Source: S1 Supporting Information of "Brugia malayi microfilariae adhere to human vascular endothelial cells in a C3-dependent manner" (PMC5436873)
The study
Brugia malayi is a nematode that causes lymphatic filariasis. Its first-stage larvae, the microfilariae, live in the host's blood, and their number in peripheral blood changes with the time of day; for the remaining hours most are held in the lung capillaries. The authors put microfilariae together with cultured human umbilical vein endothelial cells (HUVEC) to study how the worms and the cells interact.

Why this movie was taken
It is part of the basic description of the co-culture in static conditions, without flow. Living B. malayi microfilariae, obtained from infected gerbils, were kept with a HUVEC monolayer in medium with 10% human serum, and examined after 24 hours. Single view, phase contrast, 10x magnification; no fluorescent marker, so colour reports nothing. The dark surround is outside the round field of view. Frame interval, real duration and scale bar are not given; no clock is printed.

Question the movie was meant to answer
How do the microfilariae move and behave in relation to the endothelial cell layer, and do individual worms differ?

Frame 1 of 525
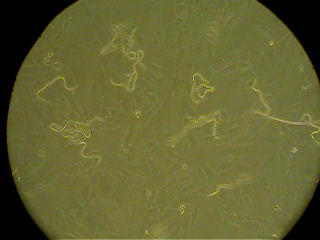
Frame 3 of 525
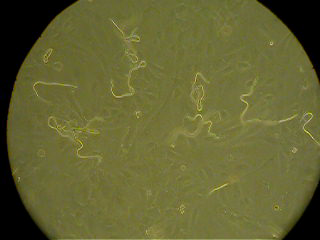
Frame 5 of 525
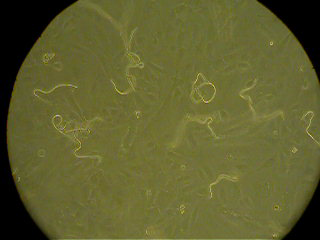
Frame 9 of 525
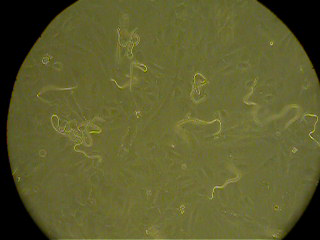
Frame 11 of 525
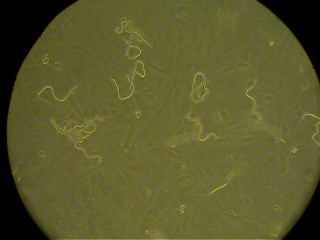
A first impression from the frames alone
Held ends merge into faint, motionless terminal strands, as if a non-contractile appendage, perhaps loose sheath, is the tether. In the close-ups the moving body stops at the same faint strand in every frame: a forked or hooked tip at the right worm's upper end, a small hook at one end of the worm beside the looped one, and a thin line running past its other end. These strands keep their shape while the body next to them changes from straight to tightly folded. The kymograph shows a steady line near the lower limit of this worm's excursions, as a fixed structure would. Brugia microfilariae usually have a sheath longer than the body. My inference is that stuck, empty sheath at the tips holds the worm, leaving the muscular body free to bend. That would separate grip from muscle activity. Cell edges or retraction fibres could look the same at this resolution.

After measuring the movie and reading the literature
Do stuck filarial larvae hang by empty sheath?
In two stuck worm larvae the held ends meet faint fixed strands that could be worm or cell; in a sharper companion movie two larvae are joined to their anchors by a pale, swinging end-piece that may be sheath or just thin tail.

The tests that would decide this, sheath and endothelial labels at high magnification, cannot be run on these files. What follows says where the faint strands are and how they behave, not what they are.

Microfilariae of Brugia wear a loose sheath, so a stuck larva might be held by spare sheath rather than by its body. The first reader saw held ends merge into faint, motionless strands.

In the two worms measured, 3 of 3 strand patches at held ends keep place and shape over 525 frames: median match 0.86-0.91, zero best shift in 96-99% of sampled frames, with drift at most 0.05 px. Worm body about 12 px away gives 0.13-0.22. But 3 of 3 plain endothelial patches are about as still, and the left hook changes at times. The strands lie on or beside cell outlines. The three end patches are stronger than about 98% of static positions, but held body adds to that. The thin line past the lower end is of ordinary strength, is less steady in the match, and does not limit the worm, which crosses it. At 320x240 pixels, stillness cannot identify material.

The sharper flow movie S3 adds something different. In 2 of 2 held larvae examined, a pale piece bridges dense body and anchor. In the left larva, clear in 8 of 30 frames, its far end stays near one hand-marked point while its near end swings. Contrast is 6-18 grey levels against 46-58 for body. This link moves, unlike the strands in S1. Left widths scatter from 6.5 to 15 px and are unusable; right widths, 3.5-4 px against a 9 px body, suit a tapered tail. Some S2 worms also have pale, thin ends. The piece probably belongs to the worm; sheath or tail is undecided.

The paper already holds much of the idea. Larvae stripped of sheath almost never bind (Fig 9), C3 collects at the tips (Fig 8B), and electron microscopy shows loose sheath on a bound worm (Fig 2). The same figure shows ends embedded in or under the cell, with branched strands at one posterior end. This favours endothelial edges or processes plus a thin held tip for S1 (about 60%). Sheath is needed, but removing it also removes the C3-bearing surface, so a leash does not follow.

Six searches found no sheath tether, though several returns were off-topic. Verdict: fixed strands seen; their nature cannot be told; sheath tether about 25% in S1. The new part is a small untested lead from two larvae in S3.

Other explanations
1) Empty or collapsed sheath as passive tether (about 25% for S1). For: exsheathed larvae almost never bind (Fig 9); sheath is loose around a bound worm (Fig 2C, D); C3 concentrated at tips (Fig 8B); S3 pale piece pivots about its far end. Against: no label; SEM shows the worm end itself embedded; S1 strands do not visibly follow the worm; exsheathing also removes the C3-bearing surface, so loss of binding does not show a leash.
2) Tapered transparent tail or head tip, or an out-of-focus end: may fully explain S3. For: pale thin ends on S2 worms; right S3 link is narrower than the body in 2 of 2 frames (3.5-4 against 9 px); tapering tail is established knowledge. Against: the left S3 strip is not consistently narrower than the body, but its widths are unreliable.
3) Pulled-out endothelial membrane (about 10%): would also swing about an anchor; similar S2 ends weigh against it.
4) Drift or repeated frames: excluded.

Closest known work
Nearest: PMC5436873 (source, opened): same worms, binding by ends, sheath needed; it proposes C3/iC3b ligands and an embedded end, not a passive sheath tether. Left as new: only the untested possibility that the S3 pale piece is sheath acting as a leash. PMC2577134 (opened by keyword): chitinase and exsheathment of B. malayi, sheath scored by wheat germ agglutinin; no tether in the passages returned. PMC3510151 (opened by keyword): B. malayi with HUVEC, leukocyte migration; no worm tethering in the passages returned. PMC5234842 (opened by keyword): leukocytes attach to B. malayi; no sheath tether in the passages returned. PMC5319744 (abstract opening only): viruses may adhere to sheathed microfilariae. Six searches returned no paper on sheath extension as a tether; several returns were off-topic, so this is weak evidence of absence.

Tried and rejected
Drift or repeated frames. Stillness as proof of an appendage: cell patches are equally still. Ridge strength as identification: held body contaminates it, and one strand is ordinary. The kymograph line as a limit of movement: the worm passes it. S3 width as proof of sheath: 7 left values scatter from 6.5 to 15 px; 2 of 2 right values are narrow; 2 of 4 controls invalid. Pale ends as specific to held worms: S2 has them. S5 and S6 lack resolution.

